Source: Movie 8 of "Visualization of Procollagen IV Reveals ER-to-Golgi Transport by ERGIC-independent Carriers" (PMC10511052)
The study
The authors put a cysteine-free GFP tag on the α1 chain of procollagen IV (cfSGFP2-col4a1), express it in human HT-1080 sarcoma cells, which also make their own collagen IV, and film its movement between the endoplasmic reticulum (ER) and the Golgi. Ascorbic acid, needed for proline hydroxylation of procollagen, is added to start ER-to-Golgi transport.

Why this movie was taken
It compares procollagen IV with a marker of the ER-Golgi intermediate compartment (ERGIC). Green is cfSGFP2-col4a1; red is mCherry-ERGIC53, a cargo receptor and established ERGIC marker. No separate ER or Golgi marker is described for this movie. It is a single merged view by live confocal microscopy, with one image every 4 s. The printed clock (h:min:s) counts from ascorbic acid addition and runs from 01:52:19 to 01:54:23, about 2 min. Some file frames are repeats. Scale bar 5 µm.

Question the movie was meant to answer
Where are the green and red signals relative to each other, and how does each move over time?

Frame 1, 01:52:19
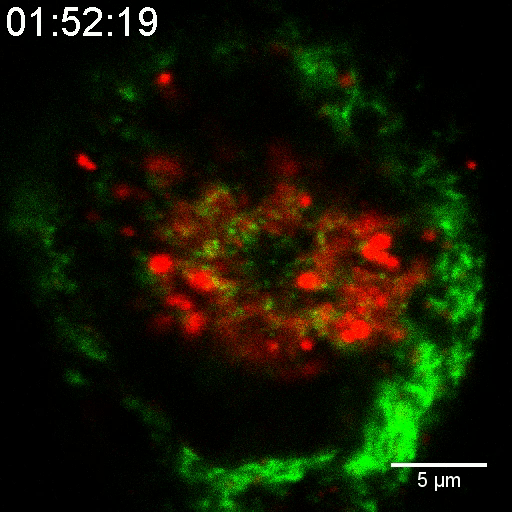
Procollagen IV is made in the ER, where three α chains fold into a trimer roughly 400 nm long, too big for a standard 60-90 nm COPII vesicle. Prolyl hydroxylase needs ascorbate to stabilise the triple helix, so adding it lets retained procollagen leave for the Golgi. ERGIC53, a lectin receptor, cycles between ER and Golgi and concentrates in the ERGIC, the usual way station for cargo. The movie asks whether procollagen IV travels through ERGIC53-rich membranes or by some other route.

Nearly two hours after ascorbate, the cell still holds a large procollagen pool in a peripheral meshwork, densest along one flank, which is probably ER judging by its reticular form. A weaker, granular pool lies in the cell centre, probably cargo that has reached the Golgi region, though no Golgi marker confirms this. ERGIC53 gathers around that central pool as compact bright bodies and a fainter haze, with a few isolated peripheral puncta. The two proteins are neighbours more than partners: procollagen grains mix with the haze and abut some bright bodies, yet most of those bodies show little procollagen. Confocal blur could make adjacent membranes look shared, and one frame cannot show which structures carry cargo.

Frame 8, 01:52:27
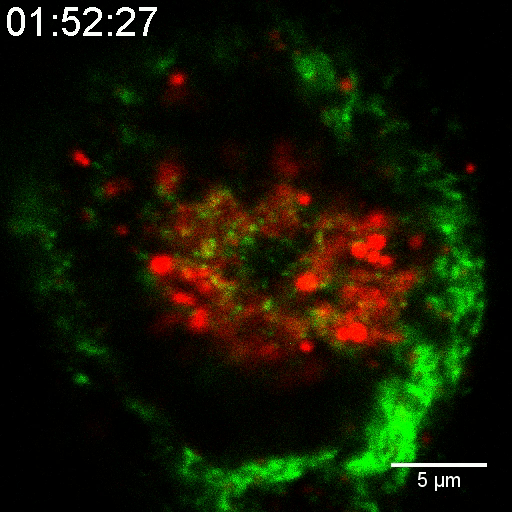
ERGIC53 membranes are the mobile partner here, while most procollagen IV stays put. Several isolated ERGIC53 puncta move without visible procollagen. The elongated one at the cell's outer edge shifts about 0.6 µm inward in 4 s, then about 1 µm back outward. Such reversals suggest opposing microtubule motors rather than one-way delivery to the Golgi, though crossing with a neighbouring punctum could blur its identity.

Beside the central pool, one compact ERGIC53 body loosens into smaller pieces, and a cluster on the opposite side opens into separate lobes. This probably reflects fission or tubulation, but membrane tilting through the focal plane could look similar.

The procollagen meshwork and most central grains barely move, as expected of cargo resident in ER and, probably, Golgi-region membranes. Procollagen becomes clearer against one ERGIC53 patch at the pool's edge, but the signals stay partly offset, so this shows contact or proximity, not shared carriage.

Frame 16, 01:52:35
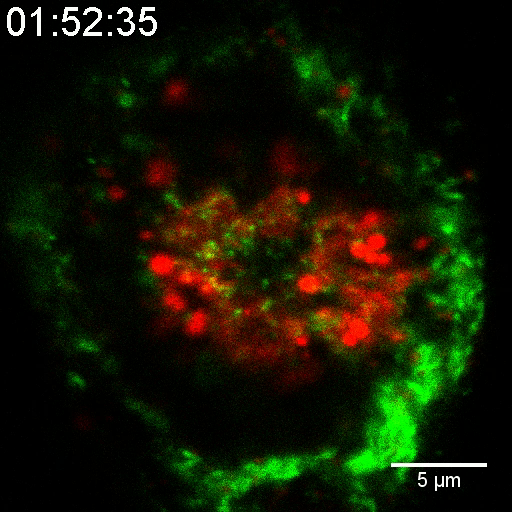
Procollagen IV and ERGIC53 separate at the edge of the central pool, which supports the earlier reading of proximity rather than shared carriage. The procollagen that lay against one ERGIC53 patch becomes a distinct short rod about 0.7 µm closer to the pool, while the ERGIC53 membrane shifts slightly the other way and a gap opens. The rod could be a small carrier or tubule heading for the Golgi region, but part of an ER tubule coming into focus could look the same.

ERGIC53 membranes keep moving without visible procollagen. One small punctum first drifts outward, then one appears about 1.6 µm closer to the pool 4 s later. If it is the same body, roughly 0.4 µm/s would fit microtubule transport. The elongated outer-edge punctum fades from its position and another peripheral body dims and broadens, probably leaving the focal plane rather than losing ERGIC53. Most of the ER-like procollagen meshwork and many central grains hold position.

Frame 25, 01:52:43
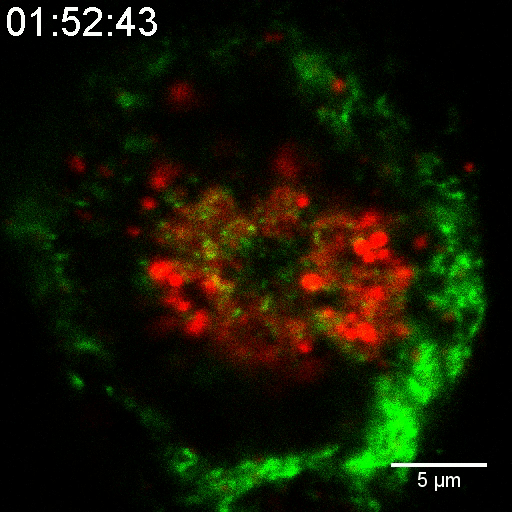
ERGIC53 puncta move both ways beside the pool, while most procollagen IV stays in place. On the side of the cell opposite the dense ER-like flank, one ERGIC53 punctum advances inward about 1.7 µm over 8 s, split across both 4 s steps. That average of roughly 0.2 µm/s, without reversal, fits minus-end-directed transport along microtubules, probably by dynein. A second punctum moves about 1 µm to the pool's edge in the first 4 s, but in the next image it is hard to find there and one lies about 1.7 µm farther out, probably the same body reversing. Neither shows obvious procollagen, although a small load could be missed.

The short procollagen rod stays at the pool's edge for 4 s, then dims and breaks into fainter pieces. Its failure to advance weakens the idea of a carrier heading for the Golgi region and favours a membrane that resides there, perhaps an ER tubule. In the last image two other small procollagen spots without ERGIC53 appear in the cytoplasm outside the pool, one drawn out into a streak. Either could be a carrier or a piece of ER entering focus.

The largest ERGIC53 cluster near the dense ER-like flank opens first into a ring-like group, then into separate lobes, suggesting clustered membranes rearranging or dividing. Neighbouring procollagen does not visibly follow them.

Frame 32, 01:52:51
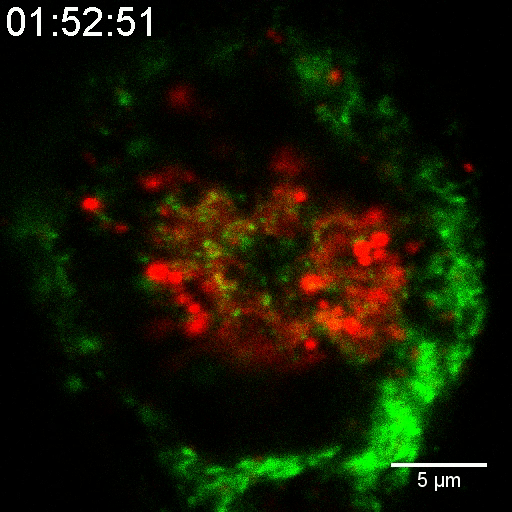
Small procollagen IV spots without detectable ERGIC53 probably move toward the pool now, beside a much larger procollagen pool that stays put. On the side opposite the dense ER-like flank, an elongated procollagen streak moves inward about 0.5 µm, then 0.9 µm, in successive 4 s steps. It lies between two ERGIC53 bodies but stays offset from both, so it could be a separate carrier on the same track or an ER tubule drawn along beside them. A second, more compact procollagen spot appears about 1.6 µm farther inward after the first 4 s, then about 0.7 µm farther, ending at the pool's edge. The 4 s gaps leave both identities uncertain.

Nearby, a small ERGIC53 punctum advances inward about 1 µm in each step, again consistent with microtubule transport. A much brighter body appears beside it and shifts about 0.6 µm; it may be an outer punctum that moved in, or a membrane rising into focus. The punctum that ran inward in the last interval slows to about 0.4 µm per step and reaches the pool's edge, dimmer, beside the procollagen rod. They are neighbours there, with no sign of delivery.

On the opposite side, ERGIC53 briefly overlaps a peripheral procollagen branch, then is gone from it while the branch remains, which looks more like crossing or transient contact than cargo pickup.

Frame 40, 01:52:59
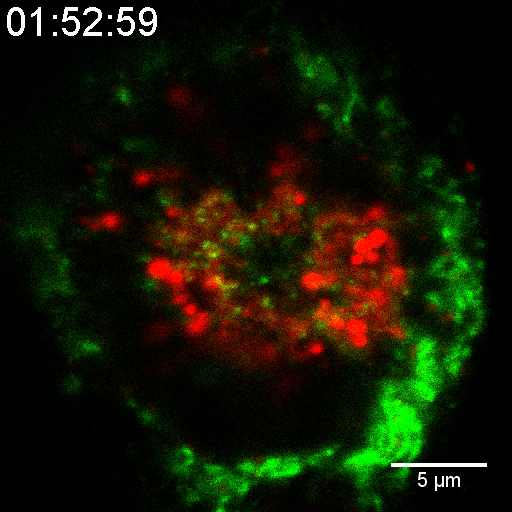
A procollagen IV streak probably finishes an inward run without ERGIC53. On the side opposite the dense ER-like flank, the streak is gone from between the two ERGIC53 bodies after 4 s, and a similar procollagen streak now lies at the pool's edge, about 2.6 µm farther along the same line. If it is the same one, roughly 0.65 µm/s fits microtubule transport and supports its reading as a carrier. A second small procollagen spot outside the pool could equally be the one that moved, and 4 s later neither is visible, so the identity and fate of the streak stay uncertain.

The bright ERGIC53 body does not keep up: it advances inward about 0.4 µm, then 0.9 µm, over successive steps. The small punctum ahead of it closes in, and by the end a dim tail trails outward from the bright body. The two have probably passed each other, which would reverse the small punctum's earlier inward run, though fusion followed by stretching would look similar.

Elsewhere, an ERGIC53 punctum leaves a peripheral procollagen patch that stays behind, again suggesting contact rather than loading. Near the dense flank, one ERGIC53 body resolves into two lobes and the larger cluster rearranges. At the inner edge of the central pool, ERGIC53 brightens against a procollagen grain that barely moves, so the two are adjacent there without travelling together.

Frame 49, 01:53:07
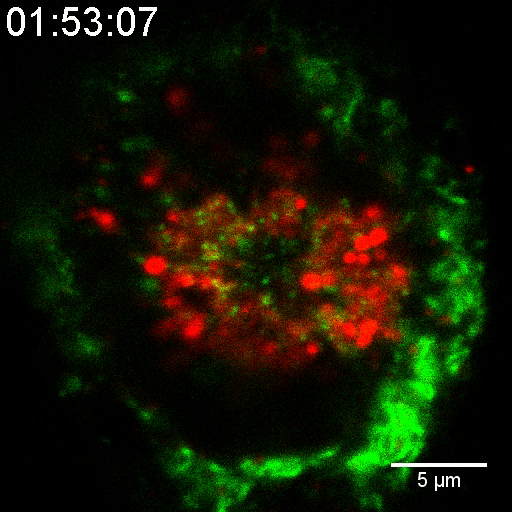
ERGIC53 membranes keep dividing and changing shape around a procollagen IV pool that mostly holds its place. On the side opposite the dense ER-like flank, a large body and its adjoining lobe come apart. Their separation roughly doubles, to more than 1.5 µm, mostly in the second 4 s, with the lobe moving inward and the larger body slightly outward. Fission, or two touching membranes pulled apart by opposing motors, could explain this. Neither takes visible procollagen with it. Near the dense flank, the large ERGIC53 cluster also opens into an upper and a lower pair of lobes.

The tailed ERGIC53 body pauses, then backs outward about 0.3 µm with its tail still attached. This makes one stretched or fused membrane more likely than the earlier reading of two passing carriers.

At the pool's edge nearest the dense flank, ERGIC53 shifts within a mixed patch, leaving its procollagen more distinct and almost stationary. That again favours neighbouring compartments over shared transport.

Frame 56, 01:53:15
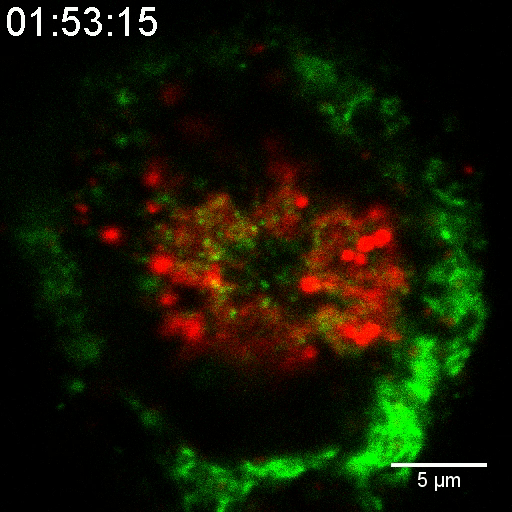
ERGIC53 membranes now separate, reverse and regroup while procollagen IV largely stays put. On the side opposite the dense ER-like flank, the tailed body loses its tail within 4 s and travels about 0.8 µm over the interval, slanting toward the pool. Small ERGIC53 puncta remain behind, consistent with fission of a stretched membrane, though separation of touching carriers is possible. Another punctum leaves the nearby pool edge, running about 1 µm outward almost entirely in the second 4 s, probably by kinesin. Neither has clear procollagen, and the neighbouring procollagen patch does not follow.

Within the same side of the pool, ERGIC53 gathers against a nearly stationary procollagen grain until their signals overlap. This could be docking or exchange, or membranes stacked in depth; no joint movement shows shared transport.

Near the dense flank, the two pairs of lobes that opened in the last interval stay apart, so that division persists for now. A separate ERGIC53 mass below them, nearer the nucleus-like dark area, draws its own lobes back into one band, so its earlier opening was probably reversible rearrangement.

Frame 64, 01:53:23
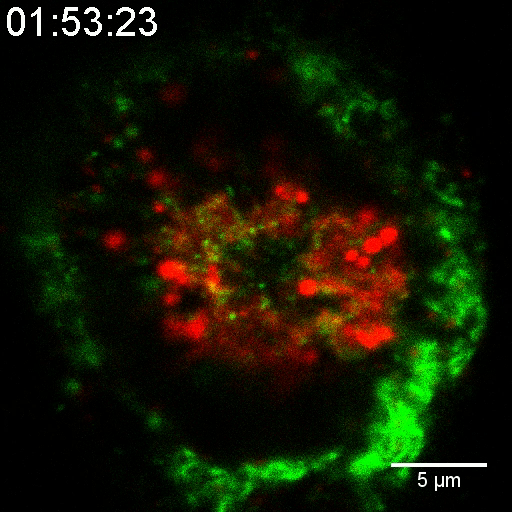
ERGIC53 membranes on the side opposite the dense ER-like flank stretch, split and reverse, again without clear procollagen IV. One body elongates outward in the first 4 s, and by the end a separate punctum lies about 1.3 µm beyond it, consistent with fission of a pulled-out membrane. Just below, a small punctum at the pool's edge moves roughly 0.8 µm outward, then returns slightly farther inward. If it is the same carrier, this again suggests competing kinesin and dynein.

At the pool edge far from the nucleus-like dark area below, a second compact ERGIC53 body appears within 4 s beside an existing one and persists, while nearby haze weakens. The membrane may have condensed or moved into focus.

The central procollagen grain overlapping ERGIC53 stays in place and remains overlapped, which favours a stable contact, or stacking in depth, over brief exchange. The ER-like meshwork hardly changes, and the lower ERGIC53 mass near the dense flank stays merged.

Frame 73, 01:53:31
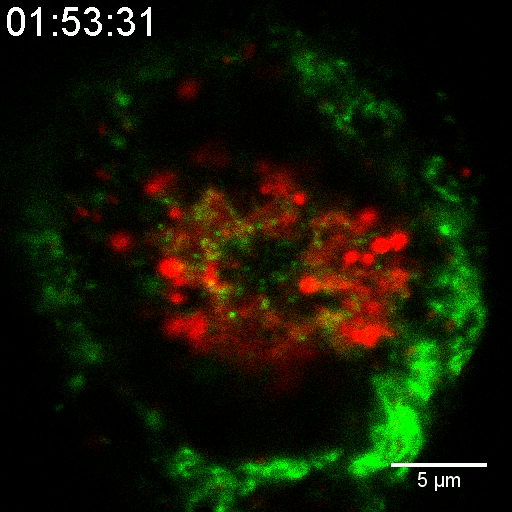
ERGIC53 membranes are again pulled about and reorganised, while procollagen IV stays largely where it was. On the side opposite the dense ER-like flank, the recently separated outer punctum is gone within 4 s and the body it left becomes broader. It may have been drawn back and refused, or left focus, so the earlier fission was possibly not lasting. Just below, the small reversing punctum now runs about 0.9 µm inward, almost all in the first 4 s, past a procollagen grain that does not follow.

At the pool edge far from the nucleus-like area, one of the two neighbouring compact bodies first strings out away from the pool, then loosens into a patch with small puncta. Its compact state was therefore transient.

Nearer the dense flank, a touching ERGIC53 pair pivots slightly, then shifts about 0.4 µm outward together, suggesting the two are tethered or joined. Neither carries clear procollagen. The central procollagen grain remains overlapped with ERGIC53 and stationary, still consistent with stable contact or stacking in depth.

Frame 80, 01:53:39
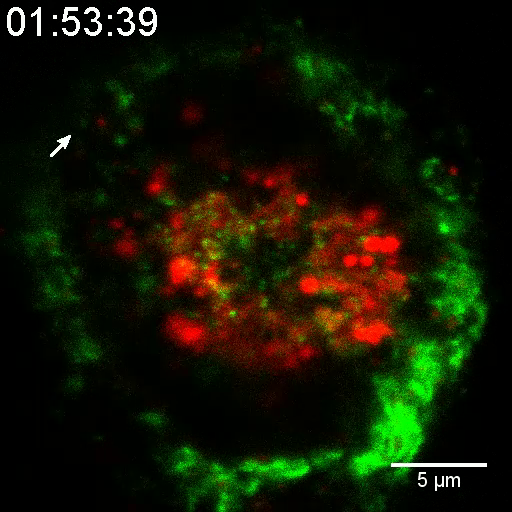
ERGIC53 membranes on the side opposite the dense ER-like flank move mainly inward now, while procollagen IV stays in place. A small punctum below the large body, which had been lying still, goes about 0.8 µm inward in the first 4 s, then becomes hard to separate from the ERGIC53 patch that overlaps the central procollagen. It may have docked or fused there, but the procollagen grains do not shift. The small punctum that reversed earlier, on the other side of the large body, now barely moves at the pool's edge. The large body also moves about 0.6 µm toward the pool, and an isolated body beyond the pool approaches by about 1.3 µm, mostly in the first 4 s. Both fit dynein-driven transport without clear cargo.

Near the dense flank, the touching pair swings back and shifts about 0.4 µm inward, undoing its outward move but staying together, which strengthens the tethered reading.

The authors' new arrow points toward the periphery, to a very faint procollagen spot. An ERGIC53 punctum lies close by but stays separate, so a procollagen carrier lacking ERGIC53 is possible there, but one frame cannot establish movement.

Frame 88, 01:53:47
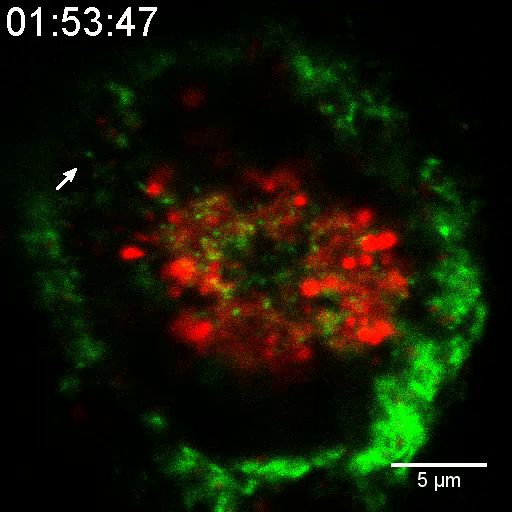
A small procollagen IV carrier is probably travelling through the peripheral cytoplasm without detectable ERGIC53, the clearest sign so far of transport outside ERGIC53-rich membranes. The spot marked by the authors' arrow ends about 1.6 µm from where it began, moving about 1.1 µm in the first 4 s and 0.7 µm in the second, mostly along the cell edge. It is barely above background in the first two images and becomes distinct only in the last. The nearby ERGIC53 punctum stays behind and dims. An average near 0.2 µm/s fits microtubule transport, though a small ERGIC53 load or an ER tubule passing through focus remains possible.

In the last 4 s a second procollagen streak, about 0.7 µm long, appears against the outer side of an ERGIC53 body at the pool's edge. The body does not move to meet it, and the signals overlap only where they touch, so this may be another carrier making contact.

Outside the pool, an ERGIC53 body that was diffuse becomes compact and much brighter in the last 4 s, by condensing or by rising into focus; it shows no clear procollagen. The isolated body that had approached the pool moves back outward about 0.9 µm, mainly in the first 4 s, so its inward run was not committed delivery. The ER-like meshwork and most central procollagen grains stay put.

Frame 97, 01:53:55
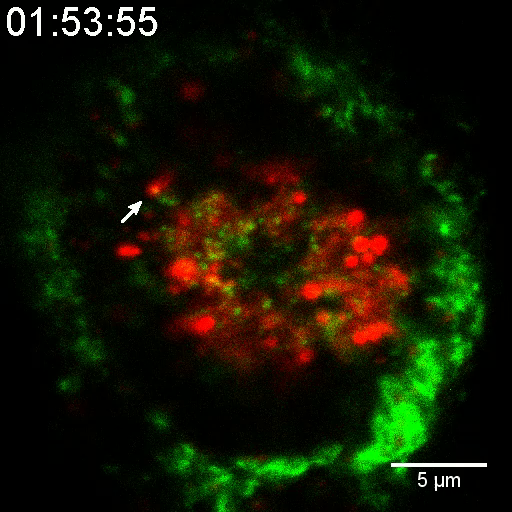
A procollagen IV carrier probably completes an inward run from the periphery to the ERGIC53-bearing edge of the central pool. The arrowed spot moves about 1.6 µm in the first 4 s, then about 2.4 µm in the second, without reversing. Roughly 0.5 µm/s toward the cell centre fits dynein on a microtubule and makes an ER tubule drifting through focus less likely. It shows no clear ERGIC53 while travelling, but ends on a bright ERGIC53 body that hardly moves and now contains both signals. The carrier may have docked there, fused, or be passing over it. The procollagen fleck on the pool-facing side of that body stays distinct from the new spot, so it does not explain the overlap. The streak seen on the body's outer side in the last interval is gone after 4 s and could, if it left focus and returned, be the real source, since the arrowed spot is not followed continuously through the last step.

Near the dense flank, the touching ERGIC53 pair rounds into two distinct lobes in the second 4 s but stays in contact, still consistent with a tether. The ER-like meshwork and most central procollagen grains stay in place.

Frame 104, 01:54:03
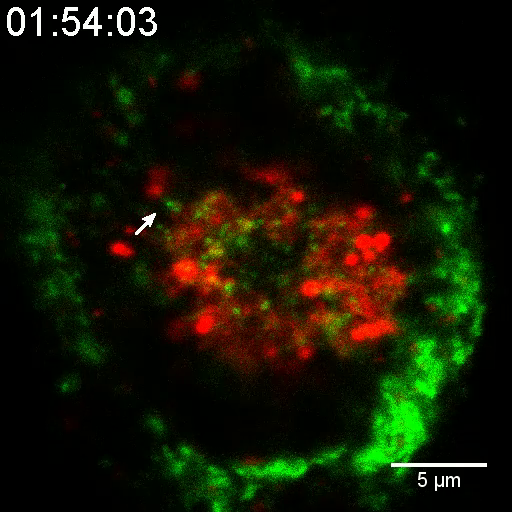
Procollagen IV probably passes the ERGIC53 body at the pool's edge and joins a procollagen fleck that already sat beside it, so stable docking or fusion with ERGIC53, left open in the last note, now looks less likely. In the first 4 s the body loses most of its procollagen signal, and a small separate spot appears between it and the fleck, about 0.4 µm farther in, while the ERGIC53 barely moves. In the next 4 s that spot is gone and the authors' arrow points to the fleck. The fleck's signal above its surroundings is now roughly twice what it was before the carrier arrived, although it had been as bright early in the movie. The carrier may have docked onto or merged with a membrane near the Golgi region, but the fleck coming into focus while the carrier was lost would look similar. A faint trace of procollagen stays briefly on the outer side of the ERGIC53 body, so not all of it need have moved on.

Below, an ERGIC53 body with a tail rounds up within 4 s, leaving a dim patch behind, consistent with fission or retraction. Near the dense flank, the touching ERGIC53 pair stays joined. The ER-like meshwork and most central procollagen grains hold position.

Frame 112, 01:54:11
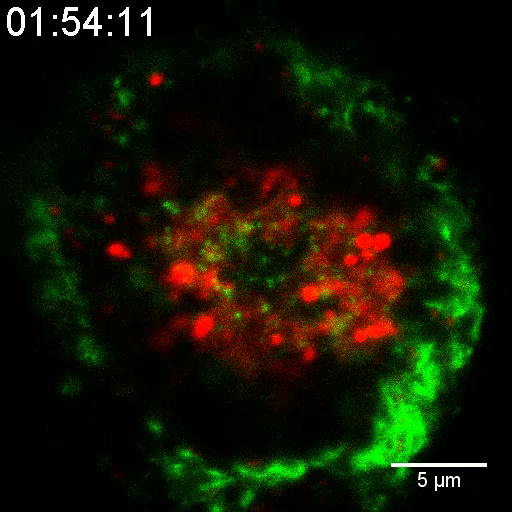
Procollagen IV at the pool's edge now appears held rather than travelling. The fleck that the arrowed carrier seemed to join stays within about 0.3 µm through both 4 s steps and keeps its raised signal. A lasting gain fits cargo that docked or merged there, but because the fleck had held this place long before the carrier came, its stillness alone says nothing about tethering of the carrier. The adjacent ERGIC53 body draws slightly outward without it, which argues further against fusion with ERGIC53.

ERGIC53 carriers, meanwhile, run mostly outward. One on the dense-flank side appears to go about 2.4 µm in two similar steps, roughly 0.3 µm/s, ending against a peripheral procollagen branch; it may be returning to ER exit sites, probably by kinesin. Opposite it, a small punctum moves outward about 1.2 µm. A diffuse peripheral body becomes compact and slides about 1.7 µm, mainly along the cell edge and faster in the first 4 s. None carries clear procollagen. The ER-like meshwork keeps its overall layout, and the touching ERGIC53 pair stays joined.

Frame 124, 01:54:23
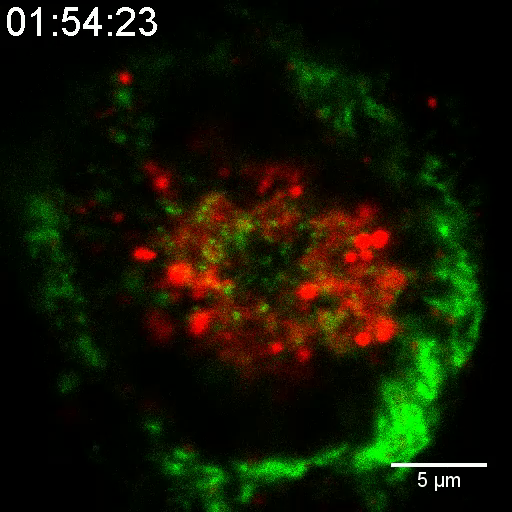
ERGIC53 membranes keep shuttling to the end, while procollagen IV's ER-like meshwork and most central grains stay put. The punctum that reached the peripheral procollagen branch near the dense flank probably leaves it after the first 4 s, running along the cell edge about 1.4 µm, then 2.8 µm, in successive steps. If it is the same body, the final speed of about 0.7 µm/s fits microtubule motors, and the branch left behind favours contact over loading. The opposite edge punctum moves about 1.6 µm, mostly after the first 4 s, and stops beside another procollagen patch.

The isolated body outside the pool lingers, then runs about 1.4 µm inward in the last 4 s, probably by dynein. Near the dense flank, the lower ERGIC53 mass splits into lobes again, so its merger was temporary; the touching pair stays joined.

The procollagen fleck at the pool's edge stays almost still to the end and remains brighter than before the arrowed carrier arrived. It has kept this site through nearly the whole movie, so it is probably a resident membrane that may have received the carrier's cargo. ERGIC53 proximity alone therefore does not demonstrate shared carriage.

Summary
Procollagen IV folds into trimers in the ER, and ascorbate-dependent hydroxylation lets it leave for the Golgi. ERGIC53 cycles between these organelles. From 01:52:19 to 01:54:23 most tagged procollagen held its place, in a peripheral meshwork (probably ER) and in central grains (probably Golgi region, though unmarked). ERGIC53 membranes surrounded and partly mixed with the central pool. They were more mobile: over 4 s about 87% of central procollagen grains but 67% of central ERGIC53 spots still had a spot within 0.2 µm (outside the pool, 77% and 56%). ERGIC53 bodies moved inward and outward at about 0.2-0.7 µm/s, often reversing, as expected of the opposing microtubule motors that drive ER-to-Golgi carriers (PMC4021352). Larger ones stretched, split and regrouped, for example at 01:53:07-01:53:31. None of the moving ones carried clear procollagen.

A minority of procollagen, in small spots without detectable ERGIC53, probably moved too. From 01:52:43 to 01:52:55 a streak and a compact spot seemed to run from the cytoplasm to the pool's edge. From 01:53:39 to 01:53:55 the spot marked by the authors did so more clearly. It overlapped an ERGIC53 body at 01:53:55, lay just past it at 01:53:59, and by 01:54:03 had apparently joined a procollagen fleck that had sat there since 01:52:31. The fleck stayed brighter to the end.

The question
Procollagen IV and ERGIC53 are mostly separate in the periphery and intermixed or adjacent centrally, with some overlap, such as the central grain from 01:53:15. ERGIC53 puncta move frequently both ways without visible procollagen, while most procollagen is stationary. The arrowed spot (01:53:39-01:53:55), and less certainly the earlier ones (01:52:43-01:52:55), suggest that procollagen carriers can move inward without detectable ERGIC53, touching an ERGIC53 body only briefly. By contrast, carriers of procollagen X in the same cell type contain ERGIC53 (PMC11930776).

The movie answers partly. Relative positions and ERGIC53 motion are clear. Independent procollagen transport rests on a few faint spots sampled every 4 s; the arrowed one is barely above background until 01:53:47 and is not followed continuously in its last step. Small ERGIC53 loads could be missed, central overlap may be stacking in depth, and delivery to the Golgi cannot be confirmed.

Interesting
1. The procollagen fleck beside an ERGIC53 body gained signal, roughly doubling above its surroundings, as the arrowed carrier reached it (01:53:59) and kept it for 24 s. The fleck may be a Golgi-edge membrane that receives carriers past the ERGIC. Low confidence, because it was equally bright at 01:52:35 and focus could change it. Test: film with a Golgi marker at faster, volumetric rates, and deplete tethers such as p115 or GM130.

2. A touching ERGIC53 pair near the dense flank swung outward and back together (01:53:31-01:53:39) and stayed joined, while the lower mass there merged and split again by 01:54:23. ERGIC membranes may be linked by tethers or thin bridges. Moderate confidence in the behaviour, low in the cause. Test: photobleach one lobe for recovery, and use correlative electron microscopy.

3. Much procollagen remains in the ER-like meshwork nearly two hours after ascorbate. It could be newly made, or excess α1 lacking α2 partners. Fairly confident it persists, unsure why. Test: add an ER marker, block synthesis with cycloheximide, and co-express α2.

